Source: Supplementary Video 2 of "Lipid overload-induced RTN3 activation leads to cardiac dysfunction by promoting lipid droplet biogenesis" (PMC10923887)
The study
The authors ask whether reticulon 3 (RTN3), a protein of the endoplasmic reticulum membrane, has a role in lipid storage in heart muscle cells under lipid overload. They use mice on a high-fat diet, cultured primary neonatal rat ventricular cardiomyocytes given the fatty acid palmitate, and heart tissue from patients.

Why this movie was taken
It is one of three live-cell series, from cardiomyocytes infected with a control adenovirus, with one that overexpresses RTN3 (this movie), or with one that knocks RTN3 down. Lipid droplets are labelled with the dye BODIPY 493/503, shown here in grey in a single panel; no other structure is labelled. The cells were treated with 500 µM palmitate for 12 h and imaged every 1 h on a confocal laser-scanning microscope (13 frames). There is no printed clock. Scale bar 10 µm.

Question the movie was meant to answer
What happens to the number, size and position of lipid droplets during 12 h of palmitate in a cardiomyocyte overexpressing RTN3?

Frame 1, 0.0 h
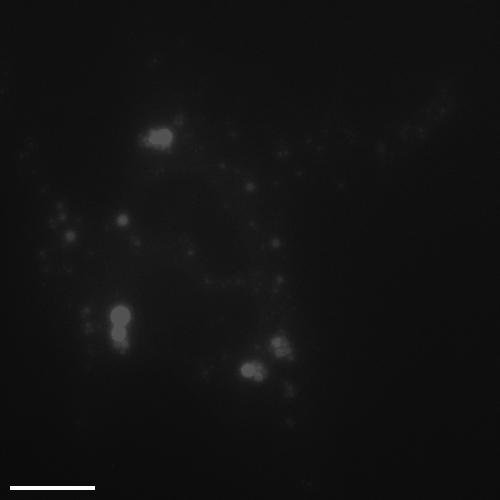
This cardiomyocyte already holds a modest store of neutral lipid at the start of the palmitate series, kept in a few clusters rather than spread evenly. BODIPY 493/503 partitions into the triglyceride and sterol ester core of lipid droplets, so the signal reports stored fat, while the ER, mitochondria, nucleus and RTN3 itself are unseen. The largest droplet is a little over 2 µm across and abuts a second one. Other clusters are tight groups of smaller droplets, and faint submicrometre puncta, probably small or nascent droplets, lie scattered between them and partly outline dark, droplet-free areas that may include the nucleus.

In heart muscle cells generally, imported fatty acid is activated to acyl-CoA and either oxidised in mitochondria or esterified by ER enzymes. The resulting triglyceride gathers between the ER membrane leaflets and buds off as droplets, which grow by local synthesis, lipid transfer or fusion, and shrink by lipolysis or lipophagy. Palmitate at 500 µM pushes this balance toward storage, and being saturated it can also stress the ER. RTN3 shapes curved ER tubules, and in other cells its long isoform, but not the short one, acts as an ER-phagy receptor (PMC5517149); which isoform is in excess here is not stated. Either could alter droplet birth, growth or turnover. This frame is the baseline for judging that; the existing droplets cannot yet be attributed to RTN3.

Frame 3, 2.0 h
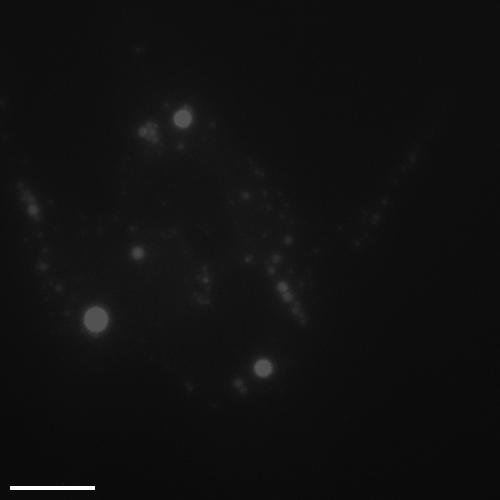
The cardiomyocyte is consolidating its stored fat into fewer, larger droplets. The touching pair, still two droplets at 1 h, is replaced by 2 h by a single sphere nearly 3 µm across. The pair's combined volume would make a sphere of about 2.7 µm, so merging explains most of the size, with newly esterified palmitate or absorbed small neighbours possibly adding the rest. Direct coalescence or CIDE-type lipid transfer could do this; hourly sampling cannot tell them apart.

Two other clusters resolve into a rounder, larger main droplet, about 2 µm wide, with small droplets now beside it. Small droplets are also being redistributed: one tight group opens into a file, and another row forms at the opposite side of the cell, probably guided by cytoskeleton or squeezed between myofibrils. Some puncta may simply have left focus, so net fat gain is uncertain, and without the control series neither change can be assigned to RTN3.

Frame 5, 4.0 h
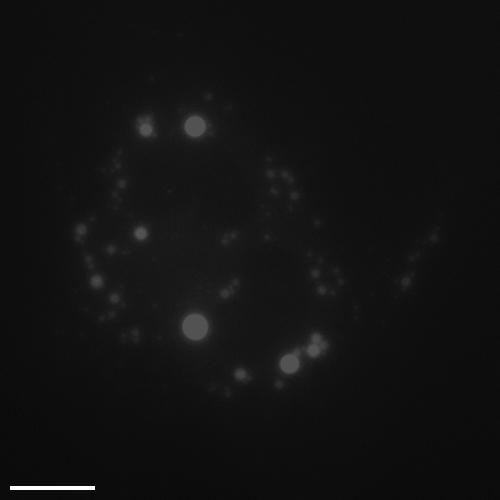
The cardiomyocyte is repositioning its stored fat while more of it becomes visible. Clearly resolved droplets rise by about half between 2 and 4 h, and those of about 1 µm or more increase too, mostly along the flanks. Growth of puncta that were too faint before, as palmitate is esterified, would explain this, although droplets moving into focus could contribute.

The largest droplet reaches about 3.1 µm, only slightly bigger than before, while the one near the upper end grows from roughly 2.2 to 2.5 µm, about half again in volume. No merger of large droplets is seen, so fresh esterification or uptake of small neighbours is the likelier source.

After allowing for drift shared by the other large droplets, the largest has travelled roughly 9 µm inward. The file of small droplets along the same flank shifts inward too and now includes several droplets near 1 µm, so that side of the cell may be retracting, although motor transport is also possible. By 4 h droplets ring two dark areas, perhaps nuclei.

The opposite file holds at 3 h; by 4 h a tight cluster sits beside the lower large droplet, probably gathered from it. That creates contacts where transfer or fusion could follow, but neither has visibly happened yet.

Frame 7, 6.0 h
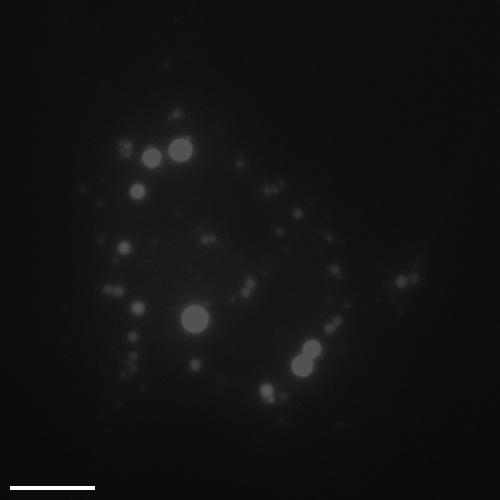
The cardiomyocyte is packing its stored fat into a few large droplets by clearing the small ones around them. By 5 h, the cluster beside the upper large droplet has largely been replaced by a single sphere, and so has most of the tight group beside the lower one. This supports the earlier suggestion that contact there would lead to transfer or fusion. Both spheres reach about 2.2 µm by 6 h, apparently more than their visible neighbours could supply, so newly esterified palmitate probably contributes, although focus and blur limit that estimate.

The upper large droplet also grows, from about 2.5 to 2.75 µm, while the largest gains little (about 3.2 µm). The lower pair now touches but remains two bodies, so contact alone does not bring immediate fusion; surface proteins and phospholipids probably resist it. The upper pair draws to about 1 µm apart.

On the near flank, two droplets that touch at 5 h, about 1.8 and 1.35 µm wide, are apart again at 6 h: one of unchanged size lies about 5 µm closer to the upper pair, and the other stays behind. If hourly sampling has kept their identities, contact here was reversible and the droplet was moved separately. RTN3's part still requires the control.

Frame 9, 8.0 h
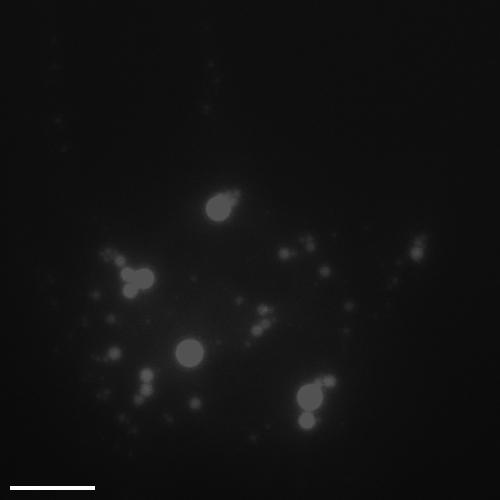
The cardiomyocyte apparently completes the merger of its lower touching pair by feeding the smaller droplet into the larger. At 7 h the smaller partner has lost roughly a quarter of its volume (about 2.2 to 1.95 µm) while the larger has grown from about 2.55 to 2.75 µm. By 8 h one sphere of about 3.05–3.3 µm remains, and the pair's combined volume nearly accounts for it. The small bodies now at the donor's position resemble satellites that already lay beside it at 7 h, so they need not be its remnant. This directional exchange suggests CIDE-type transfer, known mainly from fat and liver cells (PMC6468517), over sudden coalescence; focus limits these measurements and the last step could still be fusion.

A droplet near 2 µm now touches the enlarged one on its other side. By position it is the separate neighbour moved in, but its size would also fit the donor rolled round, with the neighbour absorbed instead.

The upper pair separates, so proximity did not commit it to merging. Its smaller member joins two flank droplets in a touching trio, still unfused, while the larger reaches about 3 µm with small droplets at its edge. The largest stays near 3.2 µm. Droplet spacing changes unevenly beyond any shared drift, probably through cell reshaping or transport along the cytoskeleton.

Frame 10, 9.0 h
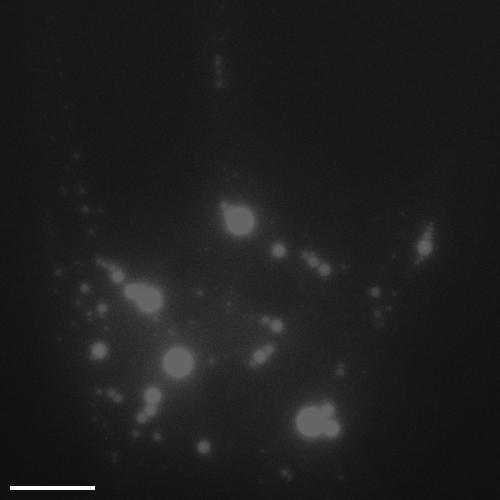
The cardiomyocyte has turned the flank trio into a pair, so contact has now probably gone on to merger or lipid transfer. The trio's 2.4 µm member has become a sphere of about 3.2 µm with a single partner near 2 µm. The whole frame is brighter and hazier, which enlarges droplet edges by perhaps 10%. Allowing for that, merging accounts for most of the gain, while newly esterified palmitate may supply the rest. One hourly step cannot separate fusion from CIDE-type transfer, and a droplet hidden behind the large one is not excluded.

The lower large droplet also looks bigger, but two smaller bodies now touch its side. Its previous partner may have been absorbed or simply rolled around it, so I would not count a second merger. The same brightness limits any claim of growth in the largest droplet or of newly formed puncta.

Droplets shift in different directions, and the trio's remnant moves about 2 µm farther from the upper large droplet, so transport or cell reshaping still continues alongside consolidation.

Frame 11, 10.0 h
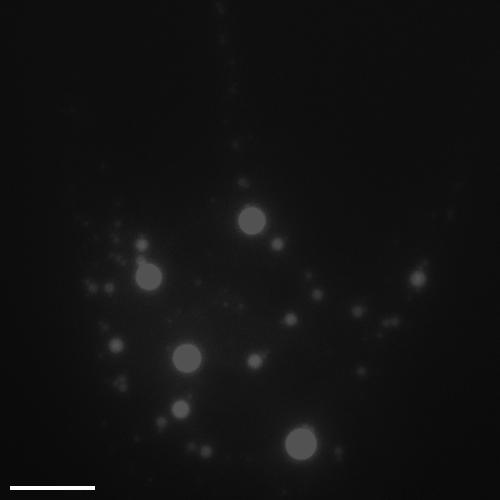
The cardiomyocyte has taken its packing of fat a step further, with three large droplets losing most of the smaller bodies touching them. The lower large droplet, flanked by two partners near 2 µm at 9 h, is now one sphere of about 3.75 µm with a faint remnant at its edge. That is roughly 1.5–1.75 times its 8 h volume, and it is now the largest droplet here. The flank pair likewise becomes a roughly 3.05 µm sphere with a body near 1 µm attached. The upper large droplet also stands clear of the small ones that clung to it, and is about 3.2 µm wide. After allowing for the 9 h haze, the combined volumes roughly account for the lower and flank spheres, so lipid transfer or fusion explains most of their growth, with room for some new synthesis. The apparent 3.2 µm of the flank sphere at 9 h was therefore probably inflated.

The formerly largest droplet, without big partners, gains only several percent in volume since 8 h (about 3.3 µm), so contact brings much faster growth, but growth does not stop without it. Several mid-sized droplets also lose small companions, and a file near the flank is replaced by one droplet of about 2 µm. The dimmer signal and focus may hide puncta. Uneven shifts of up to 4–5 µm show repositioning continues.

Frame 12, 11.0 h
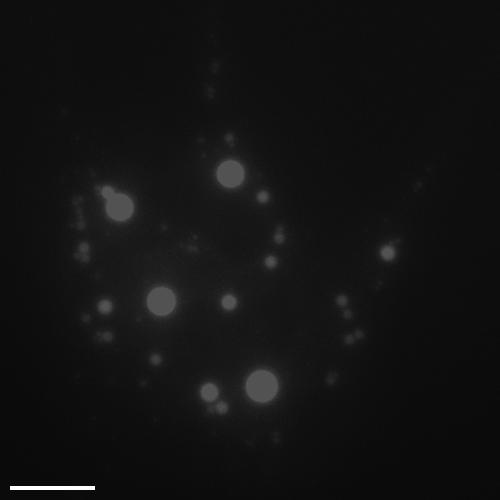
The cardiomyocyte is now in a slower phase of consolidation, mainly bringing droplets together. The ~1 µm body on the flank droplet has disappeared, and the neighbour that sat just beyond it now touches the large sphere directly. That neighbour appears to enlarge from about 1.35 to 1.6 µm, which is what absorbing the small body would give, so the body may have gone into either side. The sphere itself goes from about 3.05 to 3.3 µm, more than that body alone would supply; fresh esterification or transfer from the new partner could add the rest, though the difference is close to measurement error.

The lower large droplet also gains roughly a tenth in volume as the remnant at its edge vanishes, while the upper and the formerly largest droplet gain only about 5%, close to measurement error. Contact still accompanies the greater growth, but slow growth of the others cannot be excluded.

The whole droplet field shifts about 7 µm, which could be cell migration or stage drift. One flank shifts farther than the other, as if the cell turned or sheared slightly, so some earlier uneven movement may not have been motor transport. One droplet of about 2.1 µm apparently breaks from this pattern, ending roughly 3 µm from the edge of the largest droplet. If hourly sampling has preserved its identity, that suggests independent transport.

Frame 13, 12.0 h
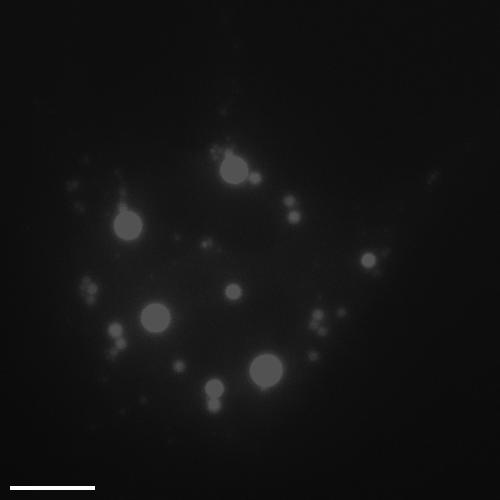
The cardiomyocyte ends the palmitate series by finishing one more transfer and setting up several others. The flank droplet's ~1.6 µm partner is reduced to a faint remnant, while the sphere rises from about 3.3 to 3.4 µm, nearly what their combined volume predicts. The other three large droplets each appear only about 5–7% larger in volume, near the limit of measurement, so the largest step again comes where droplets touched.

Small droplets now touch the upper large droplet on two sides, and the droplet pair beside the lower flank closes up. These contacts may lead to transfer but have not yet done so. Droplets on one flank move downward while several across the cell move upward, and the far-flank group tightens inward, suggesting partial rotation and contraction of the cell interior rather than stage drift alone.

Over 12 h, four spheres of about 3.3–3.9 µm have come to hold most of the visible fat. They alone contain several times the volume of all the droplets visible at the start, so gathering the first clusters cannot account for them. The cell has probably gained triglyceride from palmitate, although fat first hidden outside the focal plane may contribute. RTN3's role needs the companion series.

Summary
Palmitate entering a cardiomyocyte is either oxidised or esterified at the ER into triglyceride, which is stored in droplets. At 0 h this cell holds a few clusters, with a largest droplet of about 2.3 µm. By 2 h a touching pair has become one sphere. By 4 h about twice as many droplets can be resolved as at the start, many lie along the flanks, and they ring two dark areas. From 5 to 8 h clusters give way to single spheres, and at 7 h one partner of a touching pair shrinks as the other grows. A flank trio and the lower group consolidate by 10 h. By 12 h four spheres of about 3.3–3.9 µm dominate.

Redistribution of the first clusters is not enough to make these spheres. Summed volumes of visible droplets, assuming spheres, rise roughly four- to fivefold, so newly esterified palmitate probably contributes, although out-of-plane droplets entering focus could add to this. The cell therefore probably both gains fat and packs it into large droplets.

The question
The movie answers the descriptive question for one cell. Droplet size increases clearly (0, 4, 8, 10 and 12 h). The number of clearly resolved droplets, and of those about 1 µm or larger, roughly doubles from 0 to 4 h and then stays about level to 12 h, so new or newly visible droplets seem to replace those lost to merging. Faint puncta show no steady trend, and one plane hides others. Droplets move from clusters to a ring at 4 h, then to well-separated large spheres with small satellites by 12 h. Part of that movement is shared shift or rotation of the whole field.

In the companion series, the control cell's largest droplet stays near 1.8–2 µm and its many small droplets gather at the cell ends; the knockdown cell shows few, dim droplets, the largest about 1.5–1.8 µm at start and end. That fits a role for RTN3 in droplet growth, and RTN3 excess also increases fat in mouse liver and a liver cell line (PMC10013133). But each condition is one cell, brightness may not be comparable, and this cell already had the largest droplets at 0 h, so cause is not shown. Many cells, matched at baseline, are needed.

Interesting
1. Contact can be followed by directional lipid transfer, with the smaller droplet shrinking as the larger grows (6–7 h). This suggests CIDE-type exchange, although CIDE proteins are known mainly from fat and liver cells (PMC6468517). Contact is not always enough: a flank pair touching at 5 h is apparently apart at 6 h. Confidence is moderate to low, since hourly frames could miss fusion or confuse identities. It could be tested with minute-scale z-stacks, photobleaching of one partner, and CIDEA or CIDEC knockdown.

2. One large droplet without big partners gains about 40–50% in volume between 4 and 12 h, slowly and steadily, while the upper one more than doubles and the lower one increases nearly fivefold. Slow direct synthesis may feed all droplets while contact adds large steps; small droplets might also take in new triglyceride first and pass it on. Confidence is low to moderate, as few droplets were followed. Pulse-chase with fluorescent fatty acid, and blocking DGAT1 and DGAT2, would separate synthesis from transfer.

3. Droplets surround two dark areas at 4 h and later shift together, with flanks moving unequally. The areas may be nuclei, and the cell interior may be rotating or contracting. Confidence is low, because drift contributes and nothing else is labelled. Nuclear, ER and microtubule markers, fixed fiducials and nocodazole would test this.

